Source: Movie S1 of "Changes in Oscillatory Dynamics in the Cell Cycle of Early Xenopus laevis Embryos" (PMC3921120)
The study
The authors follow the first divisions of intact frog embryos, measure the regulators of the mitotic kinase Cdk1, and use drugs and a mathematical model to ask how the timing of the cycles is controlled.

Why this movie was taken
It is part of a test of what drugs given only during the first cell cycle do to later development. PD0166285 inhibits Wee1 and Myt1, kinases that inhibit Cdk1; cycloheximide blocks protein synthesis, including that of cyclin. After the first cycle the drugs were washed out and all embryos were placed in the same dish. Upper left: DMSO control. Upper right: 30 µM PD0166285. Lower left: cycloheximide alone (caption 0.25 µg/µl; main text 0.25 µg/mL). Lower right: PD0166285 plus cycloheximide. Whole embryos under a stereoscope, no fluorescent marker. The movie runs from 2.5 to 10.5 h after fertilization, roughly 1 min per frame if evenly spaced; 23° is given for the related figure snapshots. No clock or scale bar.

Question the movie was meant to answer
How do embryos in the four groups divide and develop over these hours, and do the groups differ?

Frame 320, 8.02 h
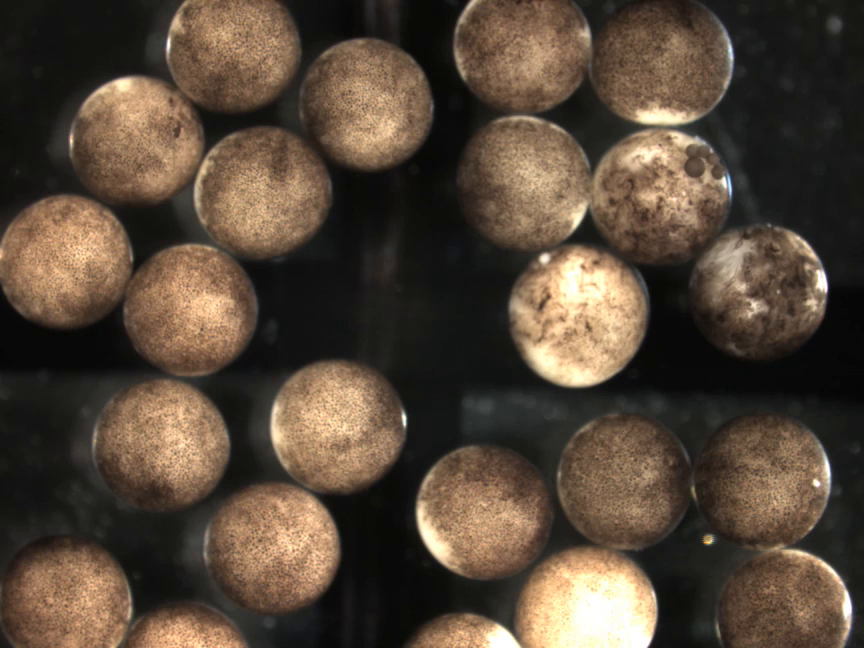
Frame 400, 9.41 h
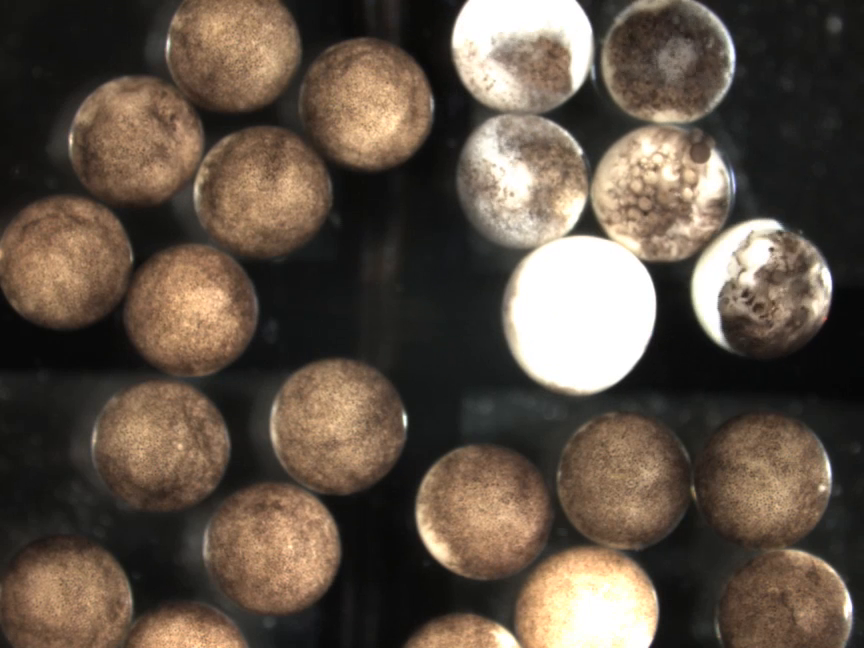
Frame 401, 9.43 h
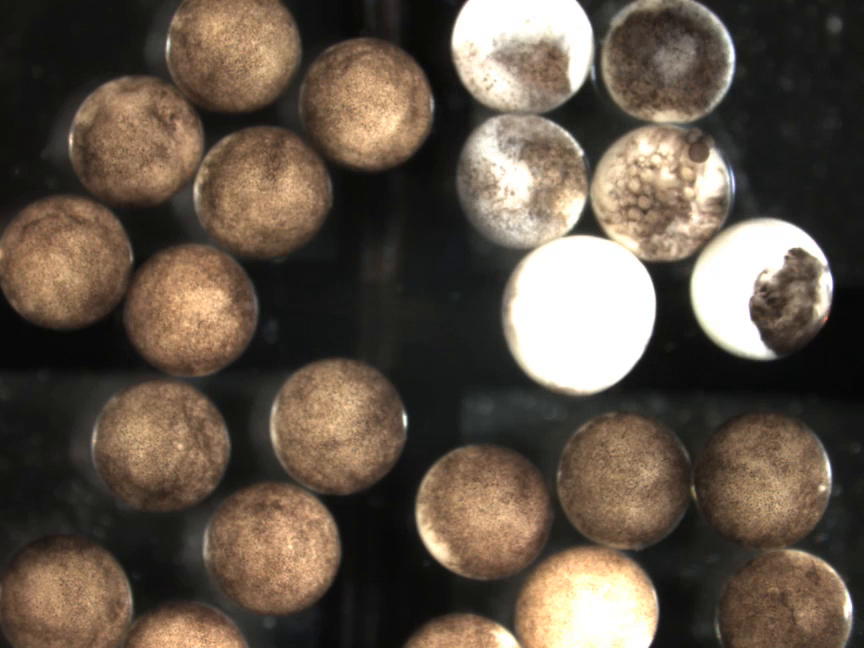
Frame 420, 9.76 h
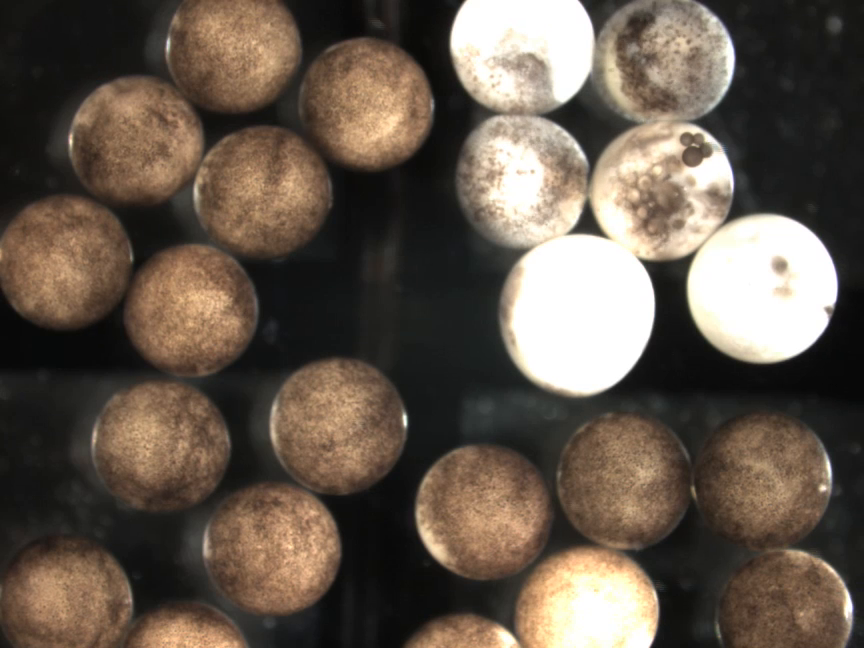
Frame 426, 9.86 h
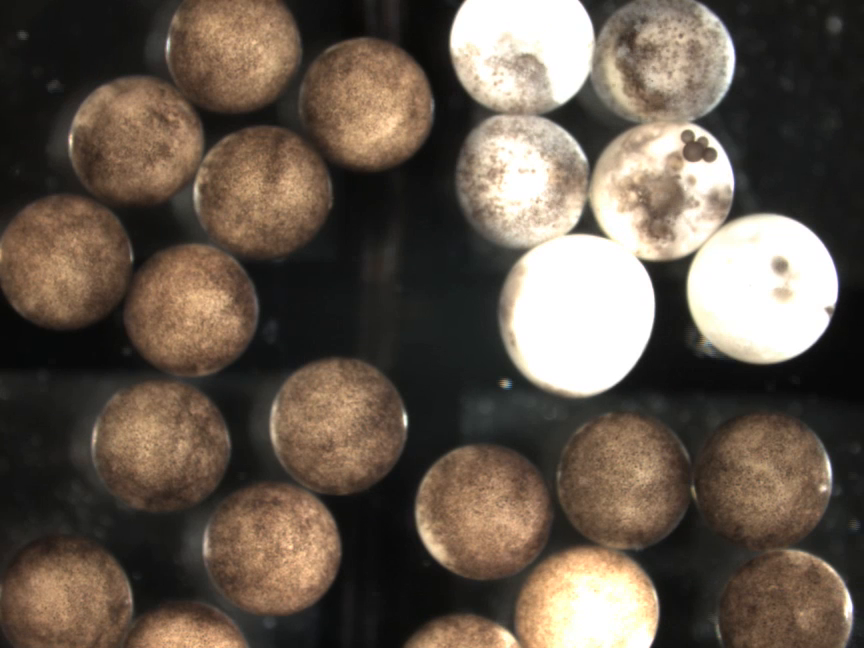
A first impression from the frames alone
Collapse starts in the well-cleaved part of a half-disordered embryo. Seen: after about 4.5 h this embryo keeps a fine cell mosaic on one side and a blotchy, poorly partitioned surface on the other. A clear rim opens beside the tidy side by 8.4 h. That side greys by 8.66 h and is white by 8.89 h, while the blotchy side still holds pigment at 9.11 h. Known: frog embryos with damaged or unreplicated DNA can cleave normally and die around gastrulation. Inference: death may need properly nucleated cells that passed the midblastula transition, so badly partitioned cytoplasm, perhaps without nuclei, would last longer. One embryo therefore carries both states inside the same envelope. Yolk simply spilling first on that side would look the same.

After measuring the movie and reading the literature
Half-disordered frog embryo whitens first in tidy half
In the one half-disordered frog embryo of six drug-treated ones, the neatly divided half turned grey and white about 20 minutes before the badly divided half, but uniformly tidy embryos beside it also greyed from one spot, so this single case does not show that tidy cells die first.

What is missing. The proposed rule needs many half-disordered embryos, nuclear labels and a caspase test. This movie holds one such embryo and no marker, so the rule is untested here.

What is seen. Of six PD0166285 embryos, one (the palest) is half tidy and half blotched from about 4.4 h. From about 8.0 h its right edge draws in. Greying begins at the lower right near frame 359 (8.7 h) and spreads through the tidy side; the rest stays brown until the whole embryo whitens in about three minutes at frames 383-386. Following surface points by optical flow, 76-87% of the smoothest quarter but 4-15% of the roughest is grey by frame 379. The result holds at four colour thresholds, with a rotation null of 3-11%. The other five embryos show no consistent relation between texture and greying. Unfollowed pixel maps did not show it clearly, even in this embryo.

What speaks against the reading. Three of three uniformly tidy siblings also grey from one spot, so a one-sided start is not special to a mixed embryo. Of two wholly disordered siblings, one breaks into large round cells from about frames 366-370, while tidy siblings are greying and before the slowest tidy one starts; the other keeps its pigment and collapses suddenly at frames 397-402, which fits the reading. Median times overlap. A rounded cell appears in the pale embryo's brown half before it whitens, so brown need not mean healthy. I first thought the greying paused at the border between halves; measured, it does not, and a tidy sibling stalls without any border.

Most likely cause, inferred. The known maternal death programme starts at a local focus, small cells turning into a grey sheet and large cells rounding up, followed by osmotic lysis. The nearest paper I opened describes half-embryo death after one-cell injection at the two-cell stage, sparing by Bcl-2, and osmotic lysis in dilute saline; the medium here was 0.1X MMR. Neither apoptosis nor lysis was tested in this movie.

In the source. Figure 7G arrows this embryo as discoordinated and shows it white at 10 h 20; the text says normal and abnormal embryos alike die at the midblastula transition. The order of collapse is not shown. DMSO, CHX and the scorable PD+CHX embryos keep their colour.

What is left. A single, well-timed embryo in which the tidy half greyed first: real as an event, a new example of a known kind of death, and not yet evidence for a rule.

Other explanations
1. Reader's reading, death needs nucleated cells past the midblastula transition and disordered cytoplasm lasts longer (about 15%). For: tracked alignment in 1 of 1 half-disordered embryo; 1 of 2 wholly disordered embryos ('right') shows almost no greying until a sudden collapse at frames 397-402. Against: the other (midR) comes apart from about frame 366-370, before tidy topR greys at frame 386; medians overlap (tidy 390, 396, 404; disordered 399, 422); the earliest of all six is the half-disordered embryo. Absence of nuclei is not shown; midR resolves into discrete cells.
2. Focus placed independently of cell order, in the tidy half by chance (about 15%). For: tidy siblings' foci lie lower left, centre and left; n=1. Against: null 3-11%.
3. Mechanical tearing or yolk spill alone (about 4%). For: the rim opens some 30-40 frames before greying. Against: tidy siblings grey by a slow spread; the rim may equally be contraction of dying tissue.
4. Imaging artefact (about 1%): DMSO, CHX and 3 of 4 scored PD+CHX embryos keep stable chroma under the same light; the fourth is too bright to score.

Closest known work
Nearest, opened: PMC2733083 (passages), a review of SAMDC-induced apoptosis in Xenopus. Same: dissociation starts in one region; injecting one cell of the 2-cell embryo kills only that half; Bcl-2 spares the half that receives it; the whole embryo then lyses by osmotic shock in dilute saline; many toxic treatments give similar dissociation. Different: the halves differ by injected mRNA, not by how well they cleaved; PD0166285 does not figure in the passages read. Left as new: one embryo whose halves differ in cleavage order, with the tidy half greying first. 
PMC2176066, opened (passages): Wee1 overexpression gives apoptosis at gastrulation; the opposite change in Wee1, and no regional timing in the passages read. 
PMC11237086, abstract only: apoptotic trigger waves in Xenopus extracts. 
PMC3156807, abstract only: unfertilized eggs die by apoptosis. 
PMC3921120, source, opened. 
Eight searches gave no paper on disordered regions outlasting well-cleaved ones; only open papers' titles and abstracts are searched.

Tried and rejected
My first report said the greying front pauses near the tidy/disordered border. Withdrawn: grey area in the pale embryo keeps growing (0.41, 0.56, 0.70 at frames 371, 376, 381), whereas midL, with no border, nearly stalls (0.33, 0.37, 0.39 at the same frames). 
A first texture map contaminated by the rim gave rho about -0.15; redone with a masked filter. Automatic circle finding merged four embryos; centres were set by hand. Earliest-pixel centroid in the pale embryo fell on bright patches with unstable chroma and was dropped.

